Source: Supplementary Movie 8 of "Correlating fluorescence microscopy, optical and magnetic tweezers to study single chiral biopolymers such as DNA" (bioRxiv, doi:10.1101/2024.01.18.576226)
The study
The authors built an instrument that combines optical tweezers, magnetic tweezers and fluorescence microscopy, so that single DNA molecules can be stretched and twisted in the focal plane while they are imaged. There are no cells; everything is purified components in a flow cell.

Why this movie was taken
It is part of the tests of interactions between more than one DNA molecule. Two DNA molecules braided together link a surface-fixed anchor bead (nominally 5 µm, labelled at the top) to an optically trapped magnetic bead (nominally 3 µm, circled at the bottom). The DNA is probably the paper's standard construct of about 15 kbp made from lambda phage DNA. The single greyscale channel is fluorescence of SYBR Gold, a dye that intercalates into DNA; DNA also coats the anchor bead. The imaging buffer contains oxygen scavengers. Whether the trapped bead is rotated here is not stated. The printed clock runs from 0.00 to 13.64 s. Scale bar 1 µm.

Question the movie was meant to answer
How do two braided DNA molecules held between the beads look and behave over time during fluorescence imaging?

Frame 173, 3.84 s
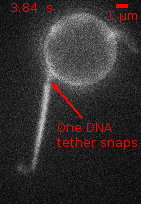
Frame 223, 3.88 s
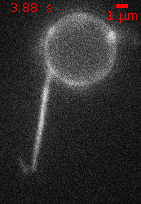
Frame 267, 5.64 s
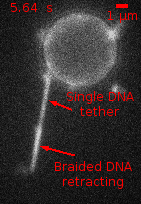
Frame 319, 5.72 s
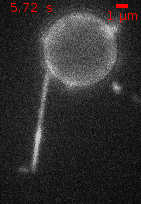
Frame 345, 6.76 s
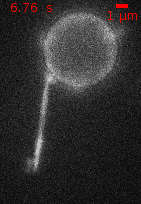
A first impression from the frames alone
The broken helix creeps and pauses along its partner for seconds, whereas the last helix collapses in under half a second. Frames: the boundary between the dim single-helix stretch and the brighter two-helix stretch starts within about 1 µm of the anchor. It peaks near 3 µm/s between 4.12 and 4.76 s, nearly pauses by 5.08 s, reaches about 6.5 µm by 8.04 s, and the helix is a coil only near 11.40 s. The survivor mostly recoils between 12.68 and 13.08 s in the same chamber. Established: a free, tensioned helix of this size should relax within about a tenth of a second. Inference: wrapping adds friction, because the free end must swivel around the survivor to undo each turn. If so, retraction speed could serve as a readout of inter-helix friction and remaining turns. The comparison is imperfect, since tension, slack and entanglement with bead DNA also differed, and there is one event of each kind.

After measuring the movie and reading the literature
A snapped DNA shrinks slowly along its partner
In the one break of this kind that was filmed, a broken DNA in a braid shrank back along the intact DNA over about six seconds, while the last DNA in the same movie took about half a second; friction between the two molecules is a likely but untested cause.

DNA molecules wound together were held between two beads until one broke. The first reader noticed that the broken strand crept back for seconds, whereas the last one collapsed quickly. This is right, for one break of each kind in this movie (1 of 1 slow; 2 of 2 fast when the lone tether of Movie 9 is added).

The test that would settle the cause, an unwound pair with one strand cut at known force, is not among the movies. Turns, force and bead rotation are not given. The cause is therefore inferred.

A kymograph shows one front leaving the anchor at 3.84 s. It peaks at 2.8 µm/s, slows with a time constant of about 2.3 s and reaches 5.9 µm by 8.1 s. Its motion is more uneven than tracking noise on a smooth front allows. The clearest halt is at 6.3-7.1 s; the pause near 5 s is weak.

The signal behaves like one molecule shortening: as the bright part shortens it gets denser, roughly conserving the total until about 6 s, then falling. It compacts along its whole remaining length, and stays about as narrow as the single tether above it. Bead, background and trapped end are steady.

The last tether snaps at about 12.68 s. Its arm swings off the axis and, by eye, halves in roughly 0.3-0.4 s and is mostly gone by 13.1 s. In Movie 9 a lone tether collapses within two sampled frames. The broken strand took 1.9 s for half and 6 s for 85%, so the measured contrast with the survivor is about 5-12 times. A simple model of free DNA gives half in 0.03-0.06 s, 30-60 times faster than the broken strand, but it also misjudges the survivor's early motion, so I do not rest the case on it.

My inference is that the partner adds resistance along the shared length. Winding is the natural source; sticky contacts or low tension remain open. Simple drag laws do not fit, and no swivelling is seen.

A further caution: the line keeps 67-71% of its brightness after the break, where two equal strands would leave 50%. Three molecules or unequal staining would explain this.

The paper shows the retraction in two frames (Fig. 4f) and calls such events entropic; I found no speed or comparison there. The nearest opened work is enzyme-driven unbraiding and DNA-DNA friction in phage capsids. What is left as new is the time course of one broken strand shrinking along its partner.

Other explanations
1. Unwound strands with sticky contacts (dye, residual protein, DNA bridges). For: uneven motion. Against: PBS imaging buffer with no added crosslinker stated. 0.2; not separable from winding without an unbraided pair.
2. Ordinary free recoil beside the partner, with lower tension or more slack in this strand. For: a bright free-end coil would also sweep down, the measured contrast with the survivor is only about 5-12 times, and tension is unknown. Against: the model gives under 0.5 s at 85-95% extension, and the free arm of the survivor leaves the axis. 0.1.
3. Bead rotation winding or unwinding the strand. For: beads are turned at 1 Hz in other experiments. Against: not stated here; a 1 s rhythm was not tested. 0.1.
4. Display, bleaching or focus artefact. Against: steady bead and background, sharp moving edge, signal roughly conserved to about 6 s. 0.02.
5. More than two molecules (can coexist with any of these). For: ratio 0.67-0.71, near 2/3, and faint second arm in frames 545-549. Against: the taut line is lost in one step; unequal staining or a slack strand could also do it. About 0.35.

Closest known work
Nearest opened: PMC3322154. Two SYBR Gold-stained DNAs wound 30 turns by tweezers, unlinked by topoisomerase II in about 8 s bursts; mentions thermal sliding of the DNAs on each other. Same: stained braid shortening over seconds. Differs: both DNAs intact, enzyme-driven. Left as new: the time course of a broken strand shrinking along its partner.
PMC10450192 (opened): exit of phi29 DNA limited by DNA-DNA sliding friction, with pauses, far above hydrodynamic drag. Same kind of cause; differs: packed in a capsid.
PMC12326010 (opened by keyword): quadruple-trap braids with topoisomerase II; my words hit only the reference list.
PMC11482784 / PMC13646288 (not opened; abstracts): braid geometry and torque.
PMC3510455 (not opened; abstract): RecA filament sliding on DNA.

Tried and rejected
Step-fit trackers locked onto brightness gradients before 4.3 s; replaced by a continuity tracker which, before the break, stayed within 0.1-1.15 µm of the anchor. Power-law spreading rejected. A single dragging head rejected as the sole picture, since density also rises at the trapped end. My earlier claim that the survivor was at least 20 times faster is withdrawn: it rested on signal leaving the line, not on arm length. Movie 9 as a second slow event: a blob appears at the anchor before the snap, but no moving front is seen. Not run: 1 Hz periodicity, wider strip for late signal loss, traced arm length of the survivor. Ten searches (17-19, 23-25, 29-31, 34) found no cut-strand retraction along a partner.

